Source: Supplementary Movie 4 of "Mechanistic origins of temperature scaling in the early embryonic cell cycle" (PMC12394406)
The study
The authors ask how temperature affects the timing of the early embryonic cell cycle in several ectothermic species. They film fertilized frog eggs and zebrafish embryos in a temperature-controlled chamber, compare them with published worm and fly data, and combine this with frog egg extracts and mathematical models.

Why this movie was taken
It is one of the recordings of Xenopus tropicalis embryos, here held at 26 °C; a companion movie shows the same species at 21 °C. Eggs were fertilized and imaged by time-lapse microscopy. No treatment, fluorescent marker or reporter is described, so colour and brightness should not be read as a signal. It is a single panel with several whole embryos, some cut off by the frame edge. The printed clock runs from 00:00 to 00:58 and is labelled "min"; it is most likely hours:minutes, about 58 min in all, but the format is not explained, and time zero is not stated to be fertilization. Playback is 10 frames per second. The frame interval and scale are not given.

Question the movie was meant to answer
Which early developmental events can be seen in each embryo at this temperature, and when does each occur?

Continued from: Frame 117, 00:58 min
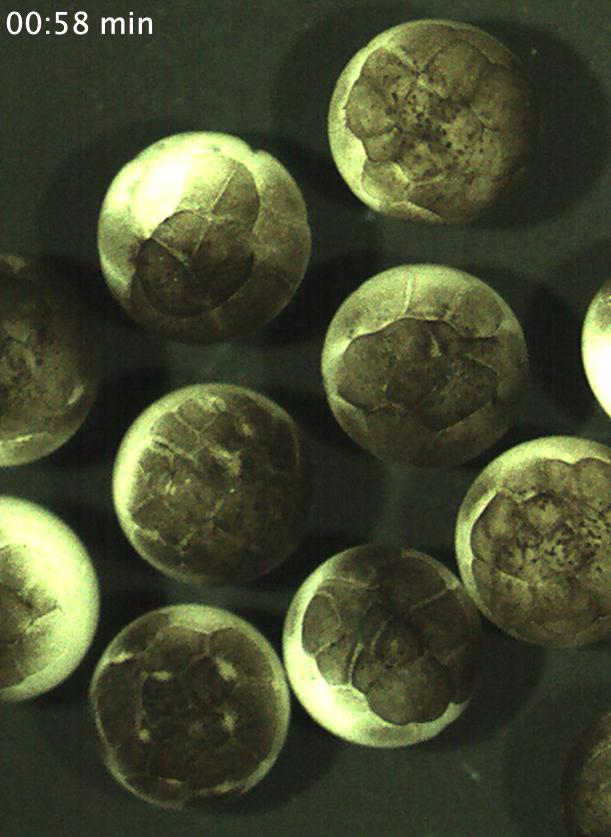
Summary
*Xenopus tropicalis* embryos divide their stored egg cytoplasm without growing. In frogs, a maternal Cdk1–cyclin B oscillator is known to set the pace, and each fall in Cdk1 activity permits cleavage. Here the oscillator is invisible and furrows are its readout. At 00:00 some embryos were already cleaving and three were smooth. Those three made their first furrows at about 00:05–00:06. Second furrows came at 00:07–00:08 in the top embryo, in both daughters almost together, at 00:09 in the right-edge one and probably at 00:10 in the left-edge one. The picture then stayed frozen from 00:11 to 00:31. By 00:32 most embryos had a pigmented animal quartet over paler, probably vegetal cells, consistent with an unseen third cleavage. Probable fourth furrows followed at 00:33–00:36 in the leaders, 00:37–00:38 in the lowest and about 00:43 in the late starters. Probable fifth furrows encircled the animal pole at 00:46–00:49 in the leaders and the lowest, and at 00:54–00:55 in the late starters. Cycles lasted roughly 12–13 minutes, both when filmed directly and when averaged across the gap, without clear slowing.

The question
The movie answers this partly, taking the clock as hours:minutes; the companion 21 °C movie labels the same clock "h". First cleavage is clear in three embryos: smooth at 00:04, furrowed from 00:05–00:06, two-celled at 00:11. Second cleavage is clear in the top embryo (00:07–00:08) and begins at 00:09 in the right-edge and probably at 00:10 in the left-edge one. Third cleavage, and second cleavage in the lowest embryo and the late starters, fall in the recording gap. Fourth furrows are visible by 00:44, but their number is inferred. Fifth is likely by 00:58, although rounding cells could re-expose older boundaries. The central and edge embryos cannot be fully staged. Fertilization is not seen, so its interval to first cleavage cannot be measured. For comparison, one embryo in the 21 °C movie took about 17 minutes between a similar radial and encircling furrow, so the clock is probably faster at 26 °C.

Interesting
Embryos appear to keep their phase differences. The right-edge embryo trailed the top one by about two to three minutes at the second and at the probable fourth and fifth cleavages. The lowest, already furrowing at 00:00, led the late starters by about five minutes in the fourth and again in the fifth. This could mean independent clocks with equal periods. Confidence is moderate; uninterrupted filming of isolated and grouped embryos would test it.

Blastomeres alternate between bulging and flattening, and several flattened shortly before furrowing, for example at 00:01–00:04 in the top embryo and 00:37–00:41 in the late starters. In amphibian eggs a relaxation wave coincides with entry into M phase and a contraction wave with exit (PMC5636809), so the flattening may be a surface sign of mitotic entry; changing adhesion is an alternative. The shape change is clear, the cause uncertain. Micropipette aspiration alongside a Cdk1 sensor, with and without myosin inhibition, would test it.

The central embryo had uneven boundaries at 00:00 and many unequal cells by 00:32, yet it divided at about 00:35 and again at 00:48–00:50, a normal period. It could be polyspermic, otherwise irregular, or simply older and tilted; the normal pace fits the last but does not exclude the others. Confidence in abnormality is low. Filming from fertilization with labelled DNA and spindles would count sperm nuclei and show whether extra spindles placed extra furrows.

